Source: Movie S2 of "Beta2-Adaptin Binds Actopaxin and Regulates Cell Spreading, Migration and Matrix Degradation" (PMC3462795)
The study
The authors study β2-adaptin, a subunit of the AP-2 complex that works in clathrin-mediated endocytosis, and test what it does in cell adhesion, shape and movement, mainly in human U2OS osteosarcoma cells.

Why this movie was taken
It is the knockdown half of a pair of cell-spreading assays; Movie S1 is the control siRNA. U2OS cells treated with siRNA against β2-adaptin (cells were used 72 h after transfection) were seeded in complete medium at 10,000 cells per well in a 24-well dish coated with 10 µg/ml collagen. Single panel, greyscale transmitted-light view of live cells, with no fluorescent marker described; 10X/0.30 objective. The caption says images were taken every 2 min over 4 h. The file has 80 frames, fewer than that would give, so the real time per frame is uncertain. No clock or scale bar is visible in the frames seen, and the delay between seeding and the first frame is not stated.

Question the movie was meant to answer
How do cells depleted of β2-adaptin attach to collagen and change in area, outline and protrusions over time, for comparison with control cells?

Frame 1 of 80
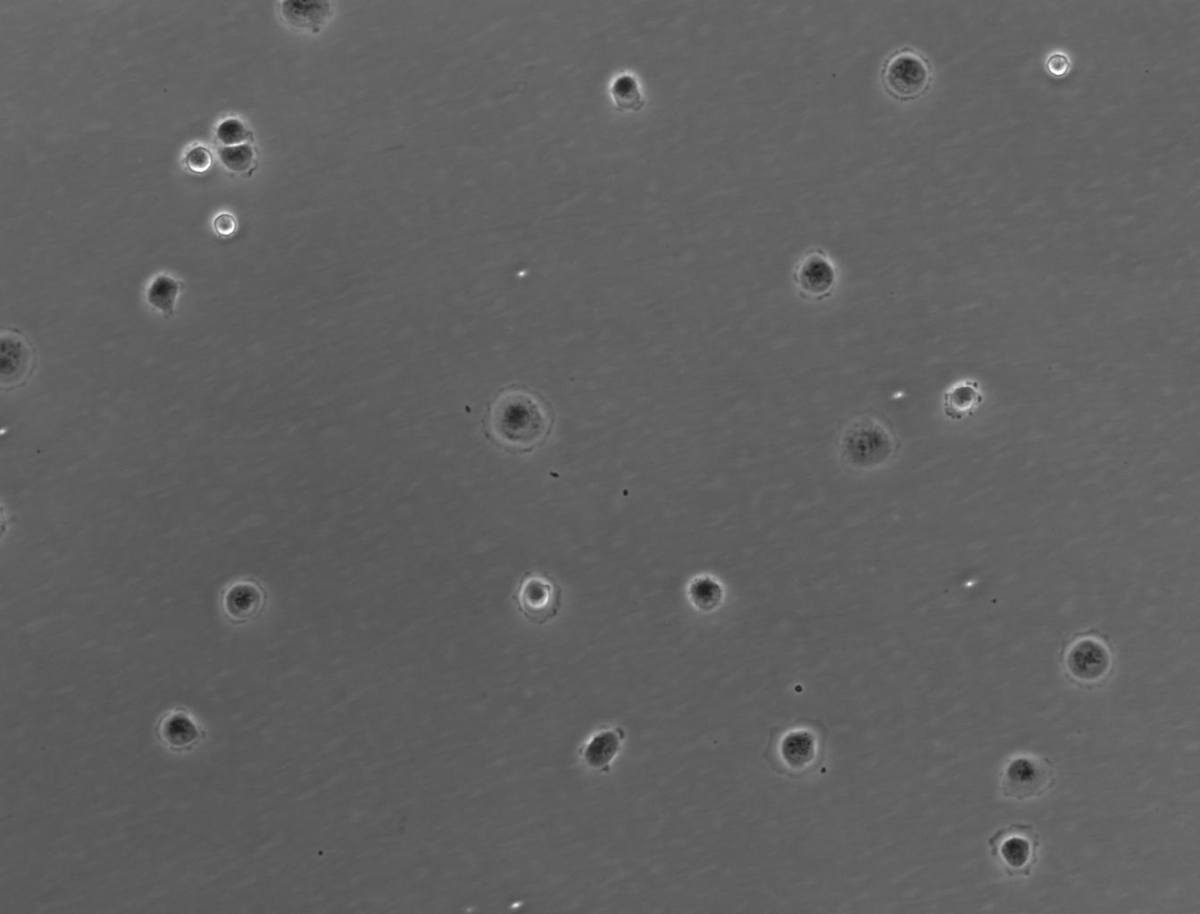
These U2OS cells are in the earliest stage of settling on collagen, and most have attached but barely spread. In adherent cells generally, collagen-binding integrins grip the matrix, actin polymerisation via Rac and Arp2/3 pushes a thin lamella outward, and myosin II then tensions the cell until some edges hold and others retract, giving it a front and rear. AP-2 recruits clathrin and cargo at the plasma membrane, so it helps internalise receptors, including some integrins, and clathrin–AP-2 structures can themselves contact the substrate. Removing β2-adaptin, a large AP-2 subunit, therefore tests whether spreading depends on this machinery; the degree of depletion cannot be seen here.

The population is not synchronous. A few small cells are still spherical, refracting light into a bright rim, and have little visible adhesion; some may be dying or late to attach. Most have a thick, dark central body with a narrow, ragged fringe, probably the first lamella and small blebs or ruffles. The most advanced, such as the large cell near the centre, have flattened into a disc with a thin skirt all around, so they are spreading isotropically. Few show any clear polarity, and most sit alone, so neighbours should constrain them little.

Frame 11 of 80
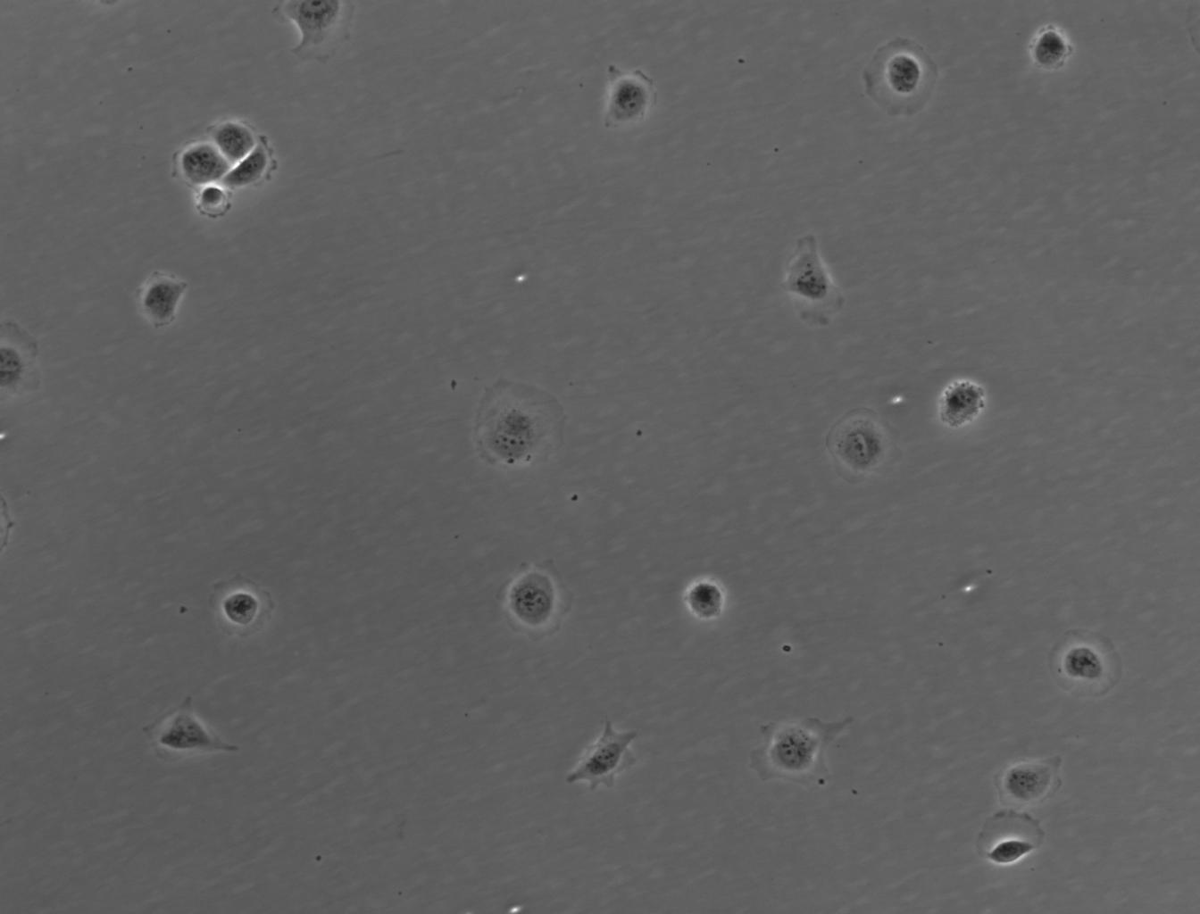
Spreading is now well under way, and the cells are diverging into different shapes. The large central cell flattened quickly at first, then slowed as its lamella became wider on one side of the nucleus. This fits actin-driven extension over new integrin contacts, later opposed by membrane tension and myosin II.

Several neighbours have already broken symmetry. The lower-left cell pulled into a triangle, another became spindly with pointed tips, and the lowest right-hand cell formed a broad fan with its body compressed at the opposite edge. Pointed corners probably mark firm adhesions between which contractile edges have drawn inward. Spreading is also reversible: one left-hand cell flattened, then its body became compact again within a thin skirt.

The three bright spheres have since attached or begun to, so they were late settlers rather than dying cells; two joined the cluster. One central cell remains compact. Depletion has therefore not blocked attachment or early spreading, but any effect on rate or shape needs the control.

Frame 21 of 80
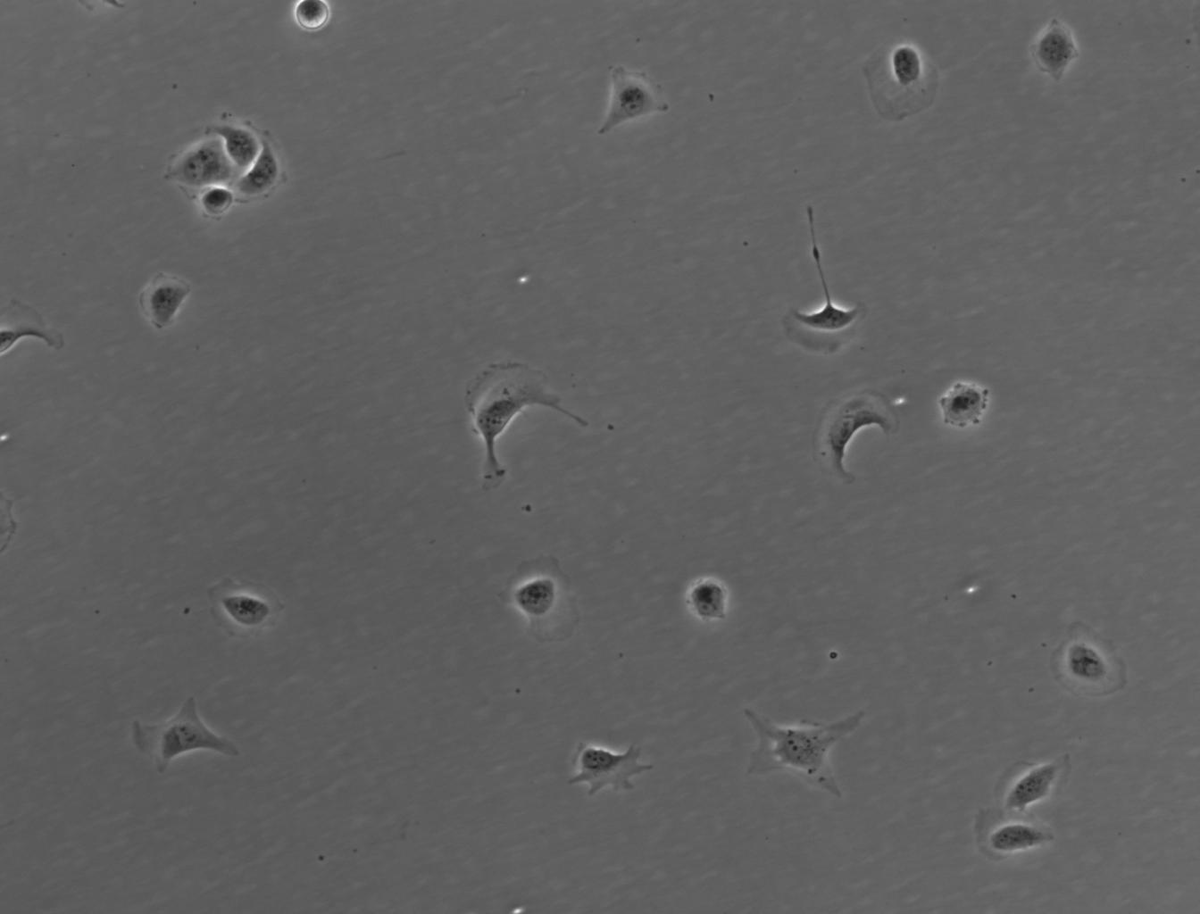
Isotropic spreading is giving way to polarity, and in two disc-shaped cells the rear fails first. The large central cell opened a small notch where its skirt was narrowest, beside the nucleus. That edge then swept inward, leaving a crescent with a broad lamella opposite and two trailing arms. The disc to its right followed later and faster. In other cells, local myosin II contraction and adhesion release can start such symmetry breaking, and probably do here. The arms mark sites still gripping collagen.

The wedge-shaped cell above moved its body toward its fan-shaped front, drawing its rear into a long, beaded tether. Forward traction thus outpaced tail release. Slow integrin turnover after AP-2 loss could contribute, but control cells may also make such tails.

Polarity is not always stable: the lowest right-hand cell's compressed body has flattened again. The cell at the top edge abruptly rounded up, perhaps entering mitosis or detaching. Two cells remain compact, so timing still varies widely.

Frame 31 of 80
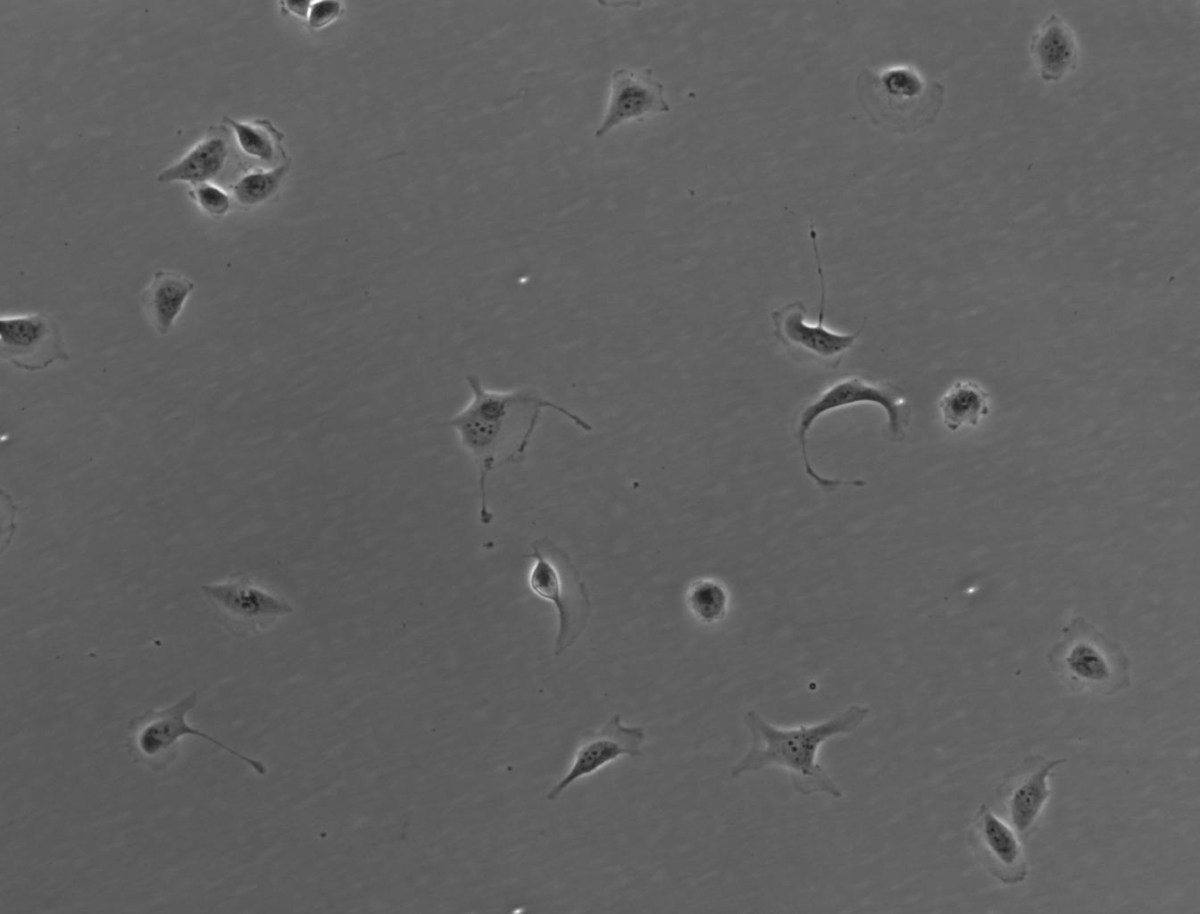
Polarity is now being remodelled as well as established. The large central cell pushed a new lamella from its concave rear into the space between its trailing arms, while its old broad front shrank to angular points. Protrusive activity thus switched sides, probably as Rac-driven actin assembly was lost at one edge and rose at the other. Its upper arm tip stayed put, but the lower foot crept outward by well over half an early cell diameter, so that arm was probably protruding at its tip as well as being stretched.

The disc below repeated the earlier sequence: its narrow side retracted past the nucleus, leaving a tall body behind a crescent-shaped lamella. The upper-right disc likewise lost its skirt on one side, baring the nucleus. The crescent cell drew one arm into a long thread, its foot still gripping. The lower-left triangular cell also moved away from a lengthening tail. Slow rear release may therefore be recurrent here, though that is not proof of an AP-2 effect.

The older tether has shortened only slightly. The rounded cell at the top edge became two adjoining spheres, so it almost certainly divided. The two compact cells still have not spread.

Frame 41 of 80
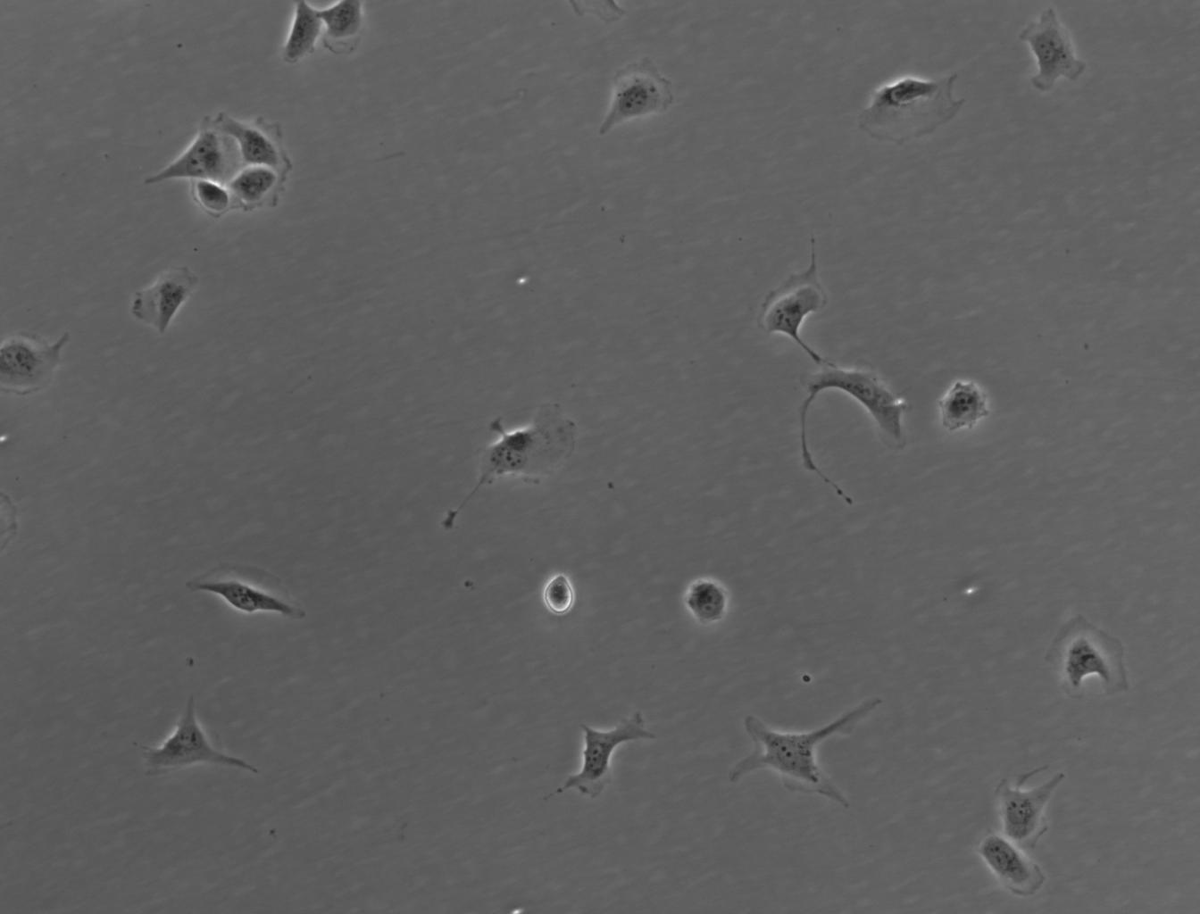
Cells are now reorganising existing contacts as well as gaining area. The central cell's new lamella absorbed one trailing arm and drew the body after it, while the opposite edge retracted to a concave rim. Its polarity has thus largely reversed, with the remaining arm as its tail. The lower-left and wedge-shaped cells shortened old tethers by bringing their bodies toward tips that stayed nearly in place, so tails can be recovered without releasing. The wedge cell meanwhile drew out a new tail toward the crescent cell; whether it grips that neighbour or collagen is unclear.

The lower-right disc opened a notch beside its nucleus, repeating the usual symmetry break, while the already one-sided upper-right cell stretched along its bare edge. The cell below centre gradually lost its lamella, became a spindle, then drew in both ends within one frame interval to form a smooth, refractile oval. That resembles the top-edge cell before it became two, so mitotic rounding is the likelier cause, although loss of adhesion under contraction would look similar at first.

The top-edge pair has flattened into two spread cells, as daughters would. Both compact cells remain unspread.

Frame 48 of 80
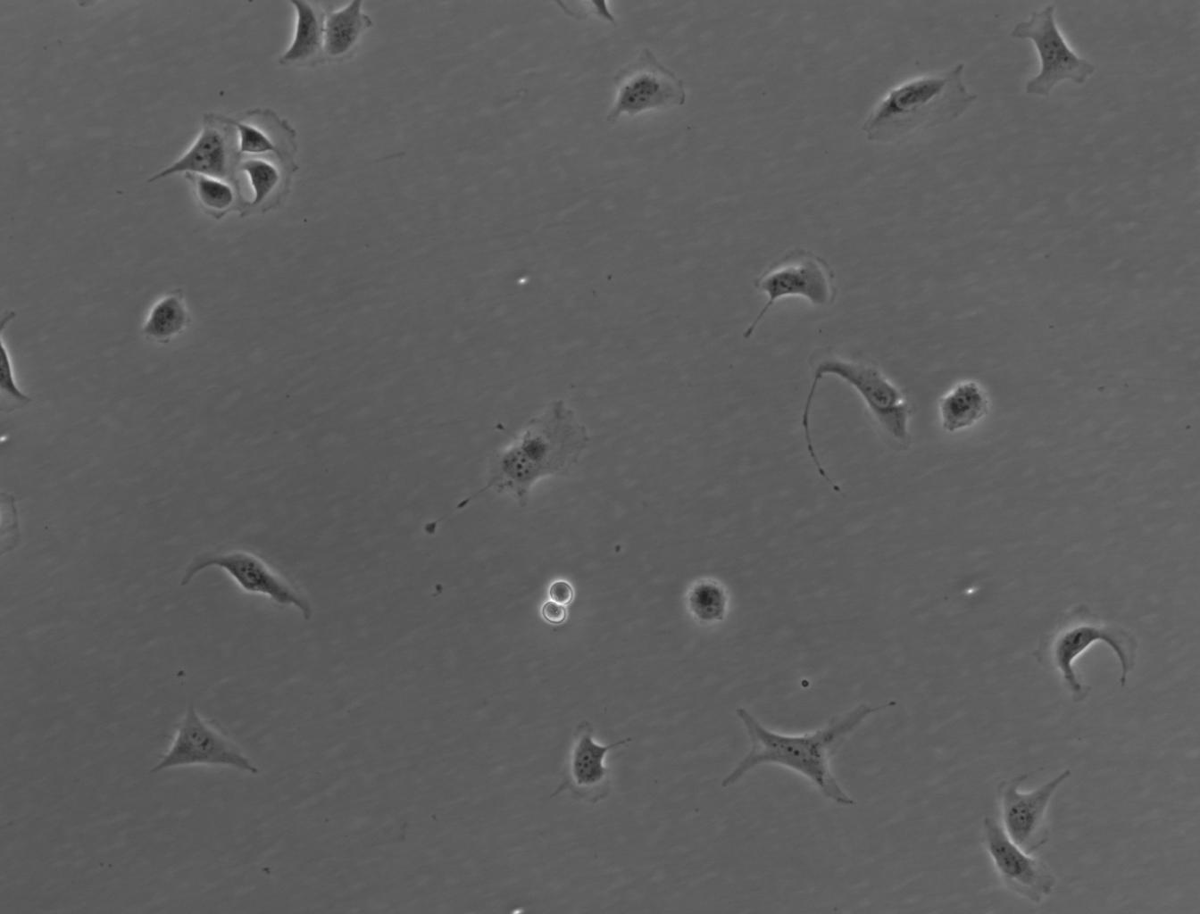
The refractile cell below centre is dividing: it became a sphere, elongated, then pinched into two similar bright bodies about six frames after it rounded. In other cells, CDK1–cyclin B1 drives focal-adhesion disassembly at mitotic entry, which permits rounding (PMC9106588). Depletion did not stop this cell from cleaving, though abscission cannot be judged here.

Tails are being thinned and recovered. The central cell's tail became a beaded strand, yet its foot remained linked to it and crept farther from the body. The foot is therefore not a fixed anchor; it probably still protrudes. The wedge-shaped cell took back both earlier tails, became a fan and drew out a new one on another side. The bead at the end of its second tail retreated to the body while the crescent neighbour barely moved, so any link between them was weak.

The lower-right disc deepened its notch into an arch with two anchored arms. Two clustered cells cleared space on their inner sides while keeping outward lamellae, perhaps because contact suppresses protrusion. The upper-left cell contracted to a compact, ruffling body. Both unspread cells remain compact.

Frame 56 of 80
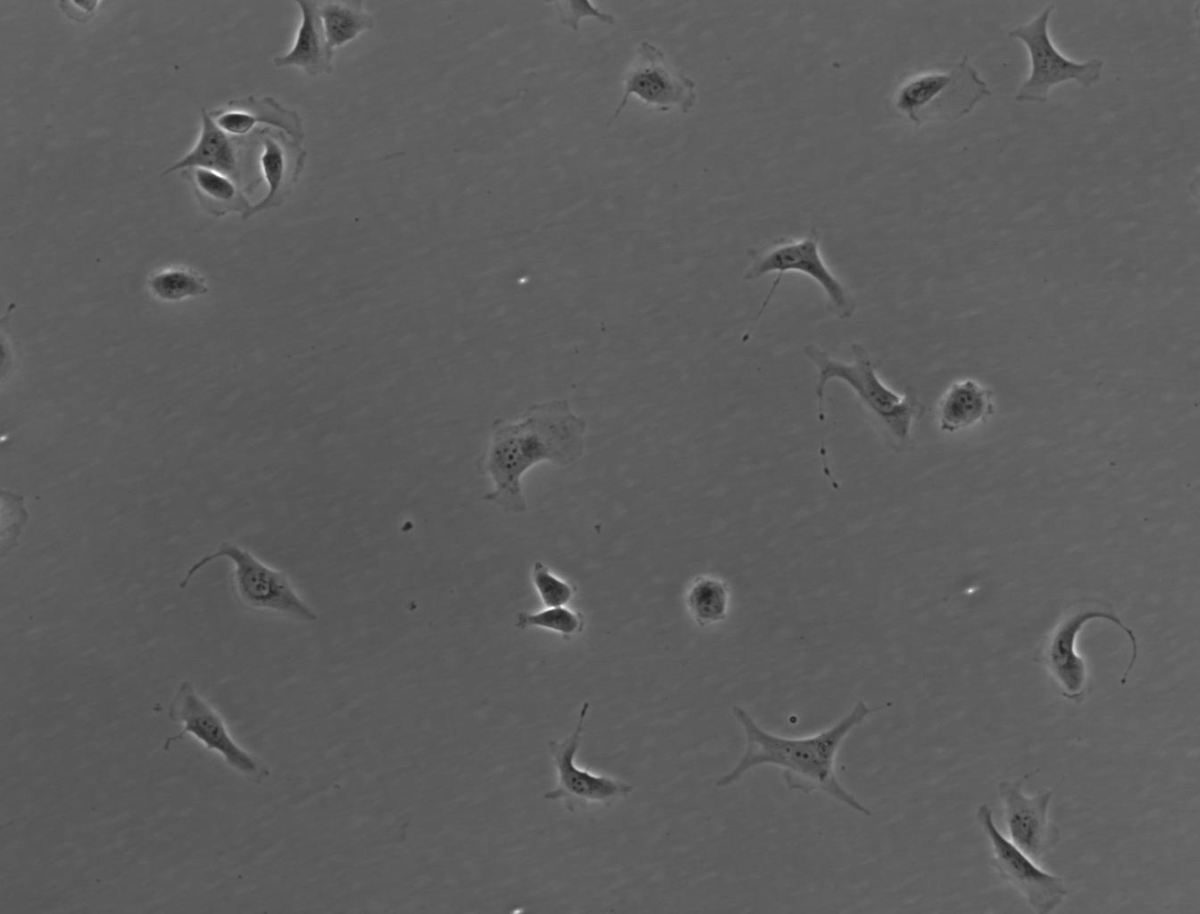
The two daughters are re-entering interphase adhesion: they stayed spherical for the first four or five frames after cleavage, put out small fringes, then flattened over the next few frames into angular, still-touching cells. In other cells, the drop in mitotic kinase activity at exit relaxes the stiff cortex and lets integrin adhesions rebuild, and surviving retraction fibres can guide respreading (PMC7614879). Whatever depletion was achieved here did not prevent quick respreading.

Elsewhere, trailing arms keep thinning. The crescent cell's tail has become a row of beads joined by barely visible strands, while its tip stayed put. This is probably membrane pearling under tension as internal actin support was lost. The lower-right arch gathered its body into one arm, drawing the other into a thread with its foot still fixed.

The central cell took the inner bead of its tail back into its margin and broadened there. Its foot crept farther out until the linking strand could no longer be seen, and it now looks like an isolated fragment. The thread probably failed between two ends moving apart. The upper-left cell moved while remaining compact, whereas the two unspread cells stayed put.

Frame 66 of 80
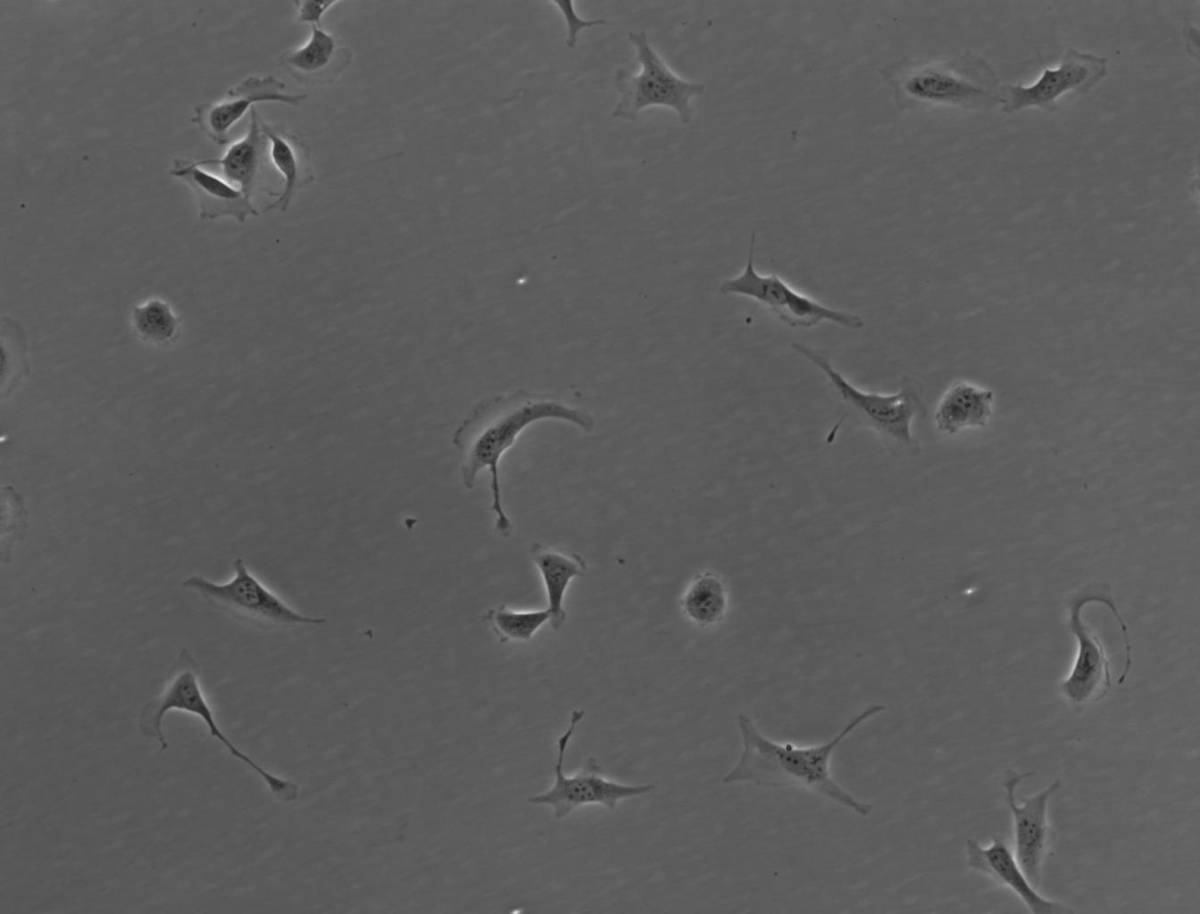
Migration is now governed by competition between protrusive fronts and arms that still hold the collagen. The central cell has repolarised again. Its upper-right lamella narrowed into an arm while the opposite margin advanced as a curved lamella, and its lower arm thinned to a footed tether. The fragment it left no longer moves steadily away, which fits outward creep having ended when the strand was lost. The bottom-left cell also stretched as its body moved away, but its far foot crept outward under a small fan. That end therefore probably still protrudes, rather than being only a tail slow to release.

Tail fates differ. The wedge-shaped cell's lower tether became so thin that its end bead looks almost isolated, though a faint strand reaches the body. The crescent cell's string of beads released its tip and shortened until one bead remained on a short thread, so it is being recovered. The arch cell's foot remains fixed.

The daughters elongate in different directions but stay joined at narrow ends, perhaps by a midbody. Two upper-right cells have met, and the uppermost clustered cell is moving away from its neighbours. The two compact cells remain rounded.

